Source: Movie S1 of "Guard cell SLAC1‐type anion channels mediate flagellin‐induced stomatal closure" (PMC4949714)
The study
The authors deliver solutions into leaves of intact Arabidopsis thaliana plants through a fine glass microcapillary placed in an open stoma (nanoinfusion). They compare how guard cells respond to flg22, a bacterial flagellin peptide, and to the stress hormone ABA, and test which signalling proteins and ion channels are involved.

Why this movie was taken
It is part of the basic description of how stomata behave with flg22. It shows one stoma in the abaxial (lower) epidermis of a wild-type leaf (apparently Col-0), seen through an upright microscope with a 40x water immersion objective. The image is greyscale with no fluorescent marker. A solution with 20 nM flg22 is infused after 10 min through a neighbouring stoma that is outside the view. Single panel; one image every 30 s, from 0 to 50 min, with the clock printed at top left. No scale bar.

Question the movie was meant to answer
Does the appearance of the stoma, its pore or the tissue around it change over the recording, and if so, when and how?

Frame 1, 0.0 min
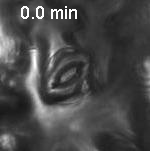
Two guard cells flank a pore in the lower epidermis, and together they decide how much CO2 enters the leaf and how much water vapour leaves. At this moment, 10 min before any flg22, they are holding that pore open. It appears as a lens-shaped gap with a paler centre, framed by a dark rim that is probably the cuticular ledges and inner guard-cell walls, so the true aperture is hard to read exactly.

From other work, guard cells stay open by keeping K+ and balancing anions in their vacuoles. Water follows, and turgor bows the paired cells apart. Closure reverses this: anion channels release anions, the membrane depolarises, K+ leaves and the cells deflate. Flg22, perceived by the receptor kinase FLS2, can trigger such closure, shutting a door that bacteria use. The experiment asks whether and how fast that happens in an intact leaf.

The surrounding pavement cells push back on the guard cells, and beneath them lie mesophyll and air spaces. The strong bright and dark patches around the stoma probably arise where light meets gas-filled spaces next to wet walls. Solution arriving through the neighbouring stoma could therefore alter this contrast independently of any guard-cell response.

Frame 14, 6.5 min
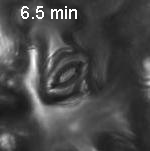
The guard cells hold the pore steadily open through these 6.5 min, before any flg22 arrives. The pore keeps the same lens shape, and its paler centre neither narrows nor widens beyond the small variation between frames. The pair shifts slightly together with its neighbours, which is movement of the leaf rather than a change in turgor.

A steady pore does not mean idle cells: ions and water probably still cross guard-cell membranes, with uptake and loss close to balanced. It also suggests that mounting and illumination are not driving closure on this timescale, so a later narrowing would be harder to dismiss as a trend already under way.

The bright and dark pattern around the stoma also persists, so the air spaces beneath have probably not flooded. That gives a dry-tissue reference for the infusion at 10 min.

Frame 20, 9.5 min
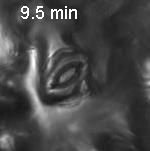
The guard cells still hold the pore open, so the stoma reaches the last half-minute before infusion with its aperture essentially unchanged. The pale centre may look a touch fuller than at 6.5 min, but the difference is too small to call opening, and there is no sign of closing. Guard-cell turgor and the back-pressure of the neighbouring pavement cells therefore probably remain in balance.

The tissue pattern around the pair also persists, which suggests that the air spaces beneath are still gas-filled and that no solution has reached them.

This completes a nearly 10 min baseline against which two separate effects can be judged. Fluid entering the air spaces should change the surrounding contrast abruptly, whereas FLS2 signalling has to engage ion channels and drain solute from the guard cells, so any closure would probably develop over minutes.

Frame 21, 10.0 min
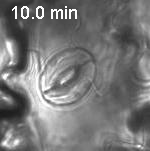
The infused solution has reached the air spaces beneath this stoma, so flg22 can now probably reach the guard cells from inside the leaf. Within one 30 s interval the dark shadows around the pair give way to a more even, translucent tissue, and both guard cells show a complete oval outline with walls meeting at each end. Liquid matches the refractive index of wet walls and cells far better than gas does, so light scatters less. The dark, rounded borders that remain toward the sides are probably trapped gas pockets, meaning that flooding may be incomplete.

The pore is still open. Its pale centre looks slimmer and brighter, but the optics changed at the same moment, so this cannot be read as closure; much of the earlier dark rim may also have been refraction at gas. Any flg22 response should therefore be judged against this flooded state. Flooding itself, by slowing CO2 diffusion or altering water supply, could also influence the guard cells.

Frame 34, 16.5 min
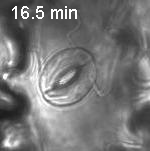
The guard cells are still holding the pore open 6.5 min after the infusion, so any flg22 signalling has not yet produced visible closure. The pale centre looks slightly fuller by 11 min and then stays much the same, which supports treating its slimmer look at 10 min as optical or a brief disturbance rather than the start of closing. Sharper pavement-cell walls beside the pair point to a small focus change, so I would not call this opening either.

From other work, FLS2 signalling can start within minutes, with kinase activation, reactive oxygen and Ca²⁺ signals, but the pore narrows only once guard cells have lost enough anions, K⁺ and water. This stoma is probably in that lag, although the movie cannot show how much flg22 reached it.

The tissue stays translucent and the gas pockets at the sides largely persist, so the air spaces remain partly flooded. Flooding alone has therefore not caused rapid closure.

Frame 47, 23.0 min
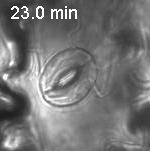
The guard cells still hold the pore fully open 13 min after infusion, so any flg22 signalling has not yet cost them visible turgor. The pale centre keeps its width and area from 17 to 23 min, and the paired cells stay the same width, measured across the pore, to within about 1%. From about 21.5 min a fine line runs along the pale centre and its middle brightens, which can make it look slimmer, but its edges have not moved inward. A small focus drift, seen as the wavy pavement-cell wall beyond the pair fades, is the likelier cause.

Net anion and K⁺ loss is therefore probably still too small to bring the inner walls together. From other work, flg22 activates S-type anion channels in guard cells, and SLAC1 and SLAH3 are needed for normal closure (PMC4855242), but the movie cannot show whether those channels have opened here.

The large gas pockets remain, with only slight changes at their edges, so the tissue stays partly flooded without affecting the aperture.

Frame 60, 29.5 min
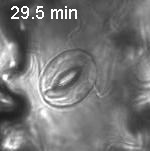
The guard cells are beginning to close the stoma, slowly, in the last 2 to 3 min before 29.5 min. Pore and pair hold their size until about 26.5 min. By 29.5 min, 19.5 min after infusion, the pale centre has lost roughly a tenth of its area and the paired cells are about 2% narrower across the pore. The inward creep is mainly along the outer wall of the upper guard cell. Details inside the cells and in the neighbouring walls also change sharpness, as with a small focus drift, but the joint narrowing of pore and pair fits a first loss of guard-cell volume better than focus alone.

Net loss of anions and K⁺, with water following, has probably just overtaken uptake. A lag of about 17 min is plausible if FLS2 signalling must first shift the balance of ion transport, although slow arrival of flg22 at these cells would give the same delay.

The gas pockets largely persist, with only small changes in brightness near their edges, so no new flooding coincides with this start.

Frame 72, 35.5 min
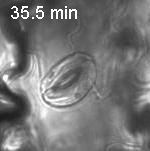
The guard cells are now closing the stoma quickly: the slow narrowing under way before 29.5 min accelerates as they lose volume. The pore has lost roughly a fifth of its area by 30.5 min and about half by 32 to 32.5 min, and by 33.5 to 34 min it is a thin, dim slit, with smaller changes afterwards. The pair shrinks with it, narrowing across the pore by about 12% in these 6 min. Most of that comes from the upper guard cell, whose outer wall flattens inward, while the lower cell largely keeps its contour; a focus drift alone would not readily produce this.

Net anion and K⁺ efflux, with water following, is the likely cause. The pavement-cell wall joined to the upper cell moves inward with it, so that neighbour probably expands into the yielded space. Coarser bodies inside the guard cells may be crowded chloroplasts or a reorganising vacuole.

The gas pockets persist, so renewed flooding is not the trigger. A lag, a slow start and then a fast phase fit flg22 signalling that progressively switches on efflux, but without a mock infusion this stoma cannot prove it.

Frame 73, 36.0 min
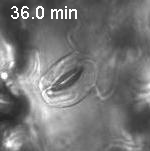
The guard cells keep the pore nearly closed, and this half-minute probably adds little real movement. Pavement-cell walls above and beside the pair sharpen while the lower guard cell's heavy outline thins, all in one 30 s step. Such a tissue-wide change points to refocusing, probably to a plane nearer the leaf surface, rather than a sudden turgor change.

The new plane is still informative: a narrow bright slit runs along the middle of a crisp dark lens. The lens is probably the cuticular ledges and the recess they enclose, and the slit the remaining gap, so its dark width should not be read as reopening. Finding a thin slit at this focus too supports genuine closure, though perhaps not a complete seal. The coarse bodies noted at 35.5 min are less distinct now, so they may have been partly a focal effect.

The gas pocket beside the pair looks smaller at its edge, but focus could explain this as readily as further flooding.

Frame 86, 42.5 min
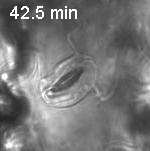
The guard cells go on losing volume and seal the pore further, so closure slows after the rapid phase but does not stop. The bright slit left between them fades steadily rather than abruptly, losing about half its contrast between 36 and 42.5 min, when only a short, faint trace is left. The crisp dark lens around it keeps nearly the same length and area, which supports reading it as the rigid cuticular ledges and their recess while the walls beneath meet.

The pair also draws in by about 5% across the pore, mostly along the upper guard cell, whose outer wall sits closer to the pore. The pavement-cell wall joined to that cell follows inward, as expected if a turgid neighbour expands into the space given up; the wall joined on the opposite side barely moves. Slight refocusing may contribute to the dimming, but not easily to this displacement.

Solute and water loss probably still exceeds uptake, with smaller gains as the walls come into contact. The gas pockets persist, so the tissue has not flooded further.

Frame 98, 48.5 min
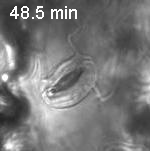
The guard cells finish closing the stoma, and about 38 min after infusion no gap can be made out between them. The faint trace of slit left at 42.5 min fades gradually until about 47 min, leaving the lens between the ledges almost evenly dark apart from small specks. The lens keeps nearly the same length and softens slightly, so a small focus drift may hide a residual gap; a complete seal is likely but not proven.

The upper guard cell still yields a little, its outer wall drawing in most near one end of the pair, while the width across the middle hardly changes. The lower cell barely moves. Solute and water loss has therefore probably slowed toward a new balance, with the pressed inner walls and turgid neighbours limiting further movement.

There is no sign of reopening, so whatever drives closure is still in force. The gas pockets persist with only minor edge changes, so new flooding does not explain this last phase.

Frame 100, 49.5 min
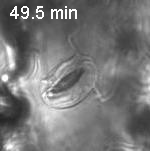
The guard cells keep the stoma shut, with no real change in this last minute. Halfway through, at 49.0 min, the pair, the pavement-cell walls and the gas-pocket edges all shift together and change sharpness, then return almost to their earlier state by 49.5 min. Guard cells are unlikely to lose and regain turgor that fast in step with their neighbours, so this is leaf movement with refocusing.

The brief sharper view does help: the lens between the ledges is crisp and dark, with only a fine line along its middle. That line is probably the seam where the inner walls meet, or at most a hairline gap. It refines the 48.5 min note, since focus was hiding this detail but not a wide opening.

Solute and water fluxes are therefore probably near balance at low turgor, with no sign of recovery almost 40 min after infusion. The sequence fits flg22-triggered closure that begins slowly after about 17 min and accelerates at about 21 min, but one stoma without a mock infusion cannot establish the cause.

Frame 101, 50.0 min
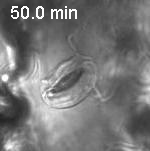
The guard cells keep the stoma shut to the end of the recording, 40 min after infusion, with no visible change in this last half-minute. The lens between the ledges stays dark and the same size, with no bright gap returning. Slightly clearer pavement-cell walls where they join the pair look like a small focus change rather than a shift in turgor. The gas pockets also persist, so the tissue remains partly flooded.

The guard cells have therefore probably settled at low turgor, with solute loss and uptake near balance. The movie ends too soon to show whether they would recover.

Overall, the tissue changed at once when fluid arrived, whereas the pore held for about 17 min, narrowed slowly for a few minutes, closed mostly between 31 and 34 min, then sealed gradually. That separation argues against closure as a direct mechanical effect of flooding. It fits delayed ion efflux after flg22 perception, but a slower effect of infusion remains possible without a mock control.

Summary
Guard cells set leaf gas exchange through turgor: solute and water uptake bows them apart, and loss lets the pore close. Here the pair held its pore open from 0 to 9.5 min. At 10.0 min infused solution displaced much of the gas beneath them, and the tissue turned translucent within one 30 s interval, with some gas pockets remaining. The pore then kept its size for about 17 min. From about 27 min pore and pair began to narrow together, slowly at first: the pore had lost roughly a tenth of its area by 29.5 min. It lost half by 32 to 32.5 min and was a thin slit by 33.5 to 34 min, with the pair about 14% narrower across the pore by 35.5 min. The slit faded to a trace by 42.5 min, no gap could be made out by 48.5 min, and the stoma stayed shut to 50 min.

From other work, flg22 perceived by FLS2 activates S-type anion channels, and SLAC1 and SLAH3 are needed for normal closure (PMC4855242); K⁺ and water follow the anions. That probably drove this closure, but the movie shows only its mechanical outcome.

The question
Yes: both the tissue and the stoma change, at different times. The tissue changes abruptly between 9.5 and 10.0 min, as fluid replaces gas, and then stays partly flooded. The open pore persists to about 27 min, starts to narrow slowly, narrows mainly between 31 and 34 min, then seals gradually by about 48.5 min.

The movie answers clearly whether and when change occurs. How is answered partly: shrinkage of the pair between about 27 and 42.5 min supports turgor loss, but the refocusing at 36.0 min and later drift prevent exact apertures or proof of a complete seal. Without a mock infusion, one stoma cannot show that flg22 was the cause. In other work, a much higher dose of flg22 fed through the transpiration stream lowered conductance of intact Arabidopsis leaves within 20 min, compared with mock treatment (PMC6472101).

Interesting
1. The two guard cells yield unequally. The upper cell's outer wall accounts for about four fifths of the pair's narrowing by 35.5 min, while the lower cell largely keeps its contour. Neighbour pressure or solute loss may differ between them. The asymmetry is fairly certain, its cause is not. Three-dimensional imaging of volumes in many stomata, with turgor manipulation of single neighbours, would test this.

2. Closure starts late, creeps for about 4 min, then accelerates. The timing is clear here, and could mean that efflux builds up or must cross a threshold before it clearly outpaces uptake; slow peptide delivery is an alternative. Infusing a tracer with different flg22 doses, alongside mock infusions and guard-cell Ca²⁺ or voltage recordings, would separate these.

3. The lens between the probable cuticular ledges keeps nearly the same length and area from 36.0 to 50.0 min while the slit beneath fades. The seal may therefore lie below the ledges, leaving an outer chamber where bacteria could still lodge. I am moderately sure, given the focus changes. Confocal stacks of stained walls before and after closure would test it.

